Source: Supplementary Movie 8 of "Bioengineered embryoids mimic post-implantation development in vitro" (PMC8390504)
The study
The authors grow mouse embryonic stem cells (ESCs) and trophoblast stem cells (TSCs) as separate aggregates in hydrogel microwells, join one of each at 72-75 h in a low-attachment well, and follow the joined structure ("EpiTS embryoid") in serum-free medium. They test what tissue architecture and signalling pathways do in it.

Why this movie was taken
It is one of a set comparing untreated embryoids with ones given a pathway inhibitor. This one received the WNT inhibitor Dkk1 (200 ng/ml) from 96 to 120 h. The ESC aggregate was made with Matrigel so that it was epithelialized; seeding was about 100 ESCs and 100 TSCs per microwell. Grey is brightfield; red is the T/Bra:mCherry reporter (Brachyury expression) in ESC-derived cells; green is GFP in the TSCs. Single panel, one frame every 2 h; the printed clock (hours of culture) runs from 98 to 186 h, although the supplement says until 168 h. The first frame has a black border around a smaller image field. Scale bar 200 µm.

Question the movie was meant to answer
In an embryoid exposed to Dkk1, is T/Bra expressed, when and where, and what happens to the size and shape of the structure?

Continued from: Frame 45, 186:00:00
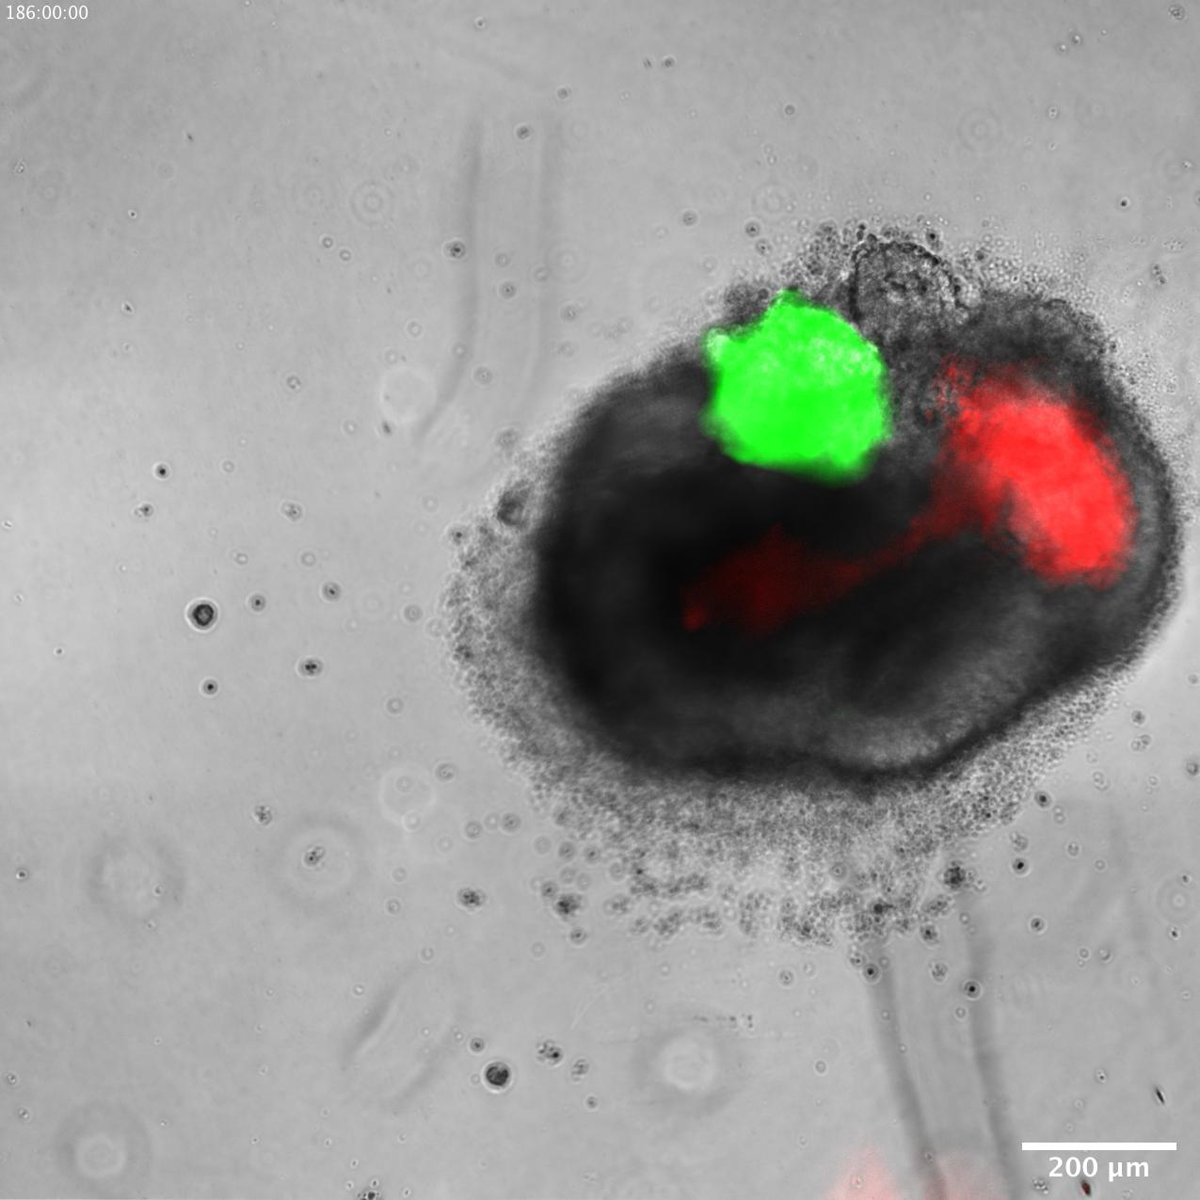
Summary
The embryoid joins ESCs, modelling epiblast, to TSCs, modelling extraembryonic ectoderm. In embryos, extraembryonic BMP4 can induce epiblast Wnt3, and WNT reception with Nodal turns on Brachyury; Dkk1 blocks that reception at LRP5/6 (PMC10233716, PMC2882367). From 98 to 120 h the ESC epithelium stays smooth, rounded and T/Bra-negative while growing slightly and shedding cells. T/Bra:mCherry first appears at 130 h as one focus near one end of the TSC border. It brightens and spreads to one pole, reaching about 195 µm by 146 h, when the ESC part is tapered, and about 250 µm by 166 h. The pole broadens into a dome. At 168 h a changed view shows about 330 µm of T/Bra territory and a faint inner strip, which by 178-182 h joins the pole as a strand. The ESC part grows from about 240-290 µm to about 850 µm, while the TSC mass does not grow and shrinks slowly in view. Late shedding and a disintegrating bleb beside the TSCs suggest that overgrown tissue is failing.

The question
Yes: T/Bra is expressed, but only after the treatment window. None is detectable at 98-128 h; it is present from 130 h, clearly polar at 146 h, and retained at 168 and 186 h. The domain is set back from the TSCs and most of the border stays negative. The ESC part roughly triples in length, tapers briefly, then becomes a broad oval without a narrow outgrowth.

Untreated epithelialized embryoids put this in context. In Movie 7 T/Bra is also absent through 120 h, so early silence is not evidence of a WNT block. Faint signal appears there from about 124 h, and Movie 5 has expression at 123 h, so onset here may be roughly 6 h late. At 146 h T/Bra covers about 11% of the ESC area here against 25% in Movie 7; at 168 h, about 18% against 25%. Final size and aspect ratio are nearly the same as in Movie 7 (about 1.6 at 168 h), so growth and shape look unimpaired. Movie 5, by contrast, extends into a curved body, so untreated embryoids vary. These are single embryoids with possibly different displays.

A larger caution is that the files supplied for Movie 9 (LeftyA) and Movie 10 (Noggin) are frame-for-frame identical to this one through 168 h. At most one label can be right, so nothing here can be credited to Dkk1, LeftyA or Noggin without the original data. Apparent medium changes near 120, 144 and 168 h support the printed clock, and 120 h closes the window under all three labels.

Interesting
1. A T/Bra-positive strand joins the pole to the dark core (168-186 h). It could be ingressed mesendoderm or axial mesoderm, or cells switching on Brachyury in place. Untreated Movie 7 also shows inner T/Bra signal late, so it is probably not a treatment effect. The strand is convincing; its identity and depth are not. Light-sheet tracking and FOXA2, NOTO and SOX17 staining would test this.

2. Small GFP-positive patches lie near the T/Bra pole at 146 and 168 h, and distal patches precede T/Bra at 122 h. Scattered TSCs might bias where Brachyury starts, or merely sit there; gastruloids polarize T/Bra without any extraembryonic cells (PMC5702072). Turning makes co-location uncertain, so confidence is low. Adding or ablating small TSC clusters, with a WNT reporter, would test it.

3. The TSC mass fails to grow while the ESCs expand: within each run of constant display it rises slightly before 142 h, then falls (about 295 to 263 µm from 144 to 166 h, and 271 to 235 µm from 168 to 186 h). In untreated Movie 7 it shrinks even more. The TSCs may stop dividing, differentiate, die, be buried or lose GFP. I am fairly sure of the lack of growth, less of the cause. EdU, cleaved caspase-3 and CDX2/EOMES staining, plus FGF4/heparin addition, would separate these.

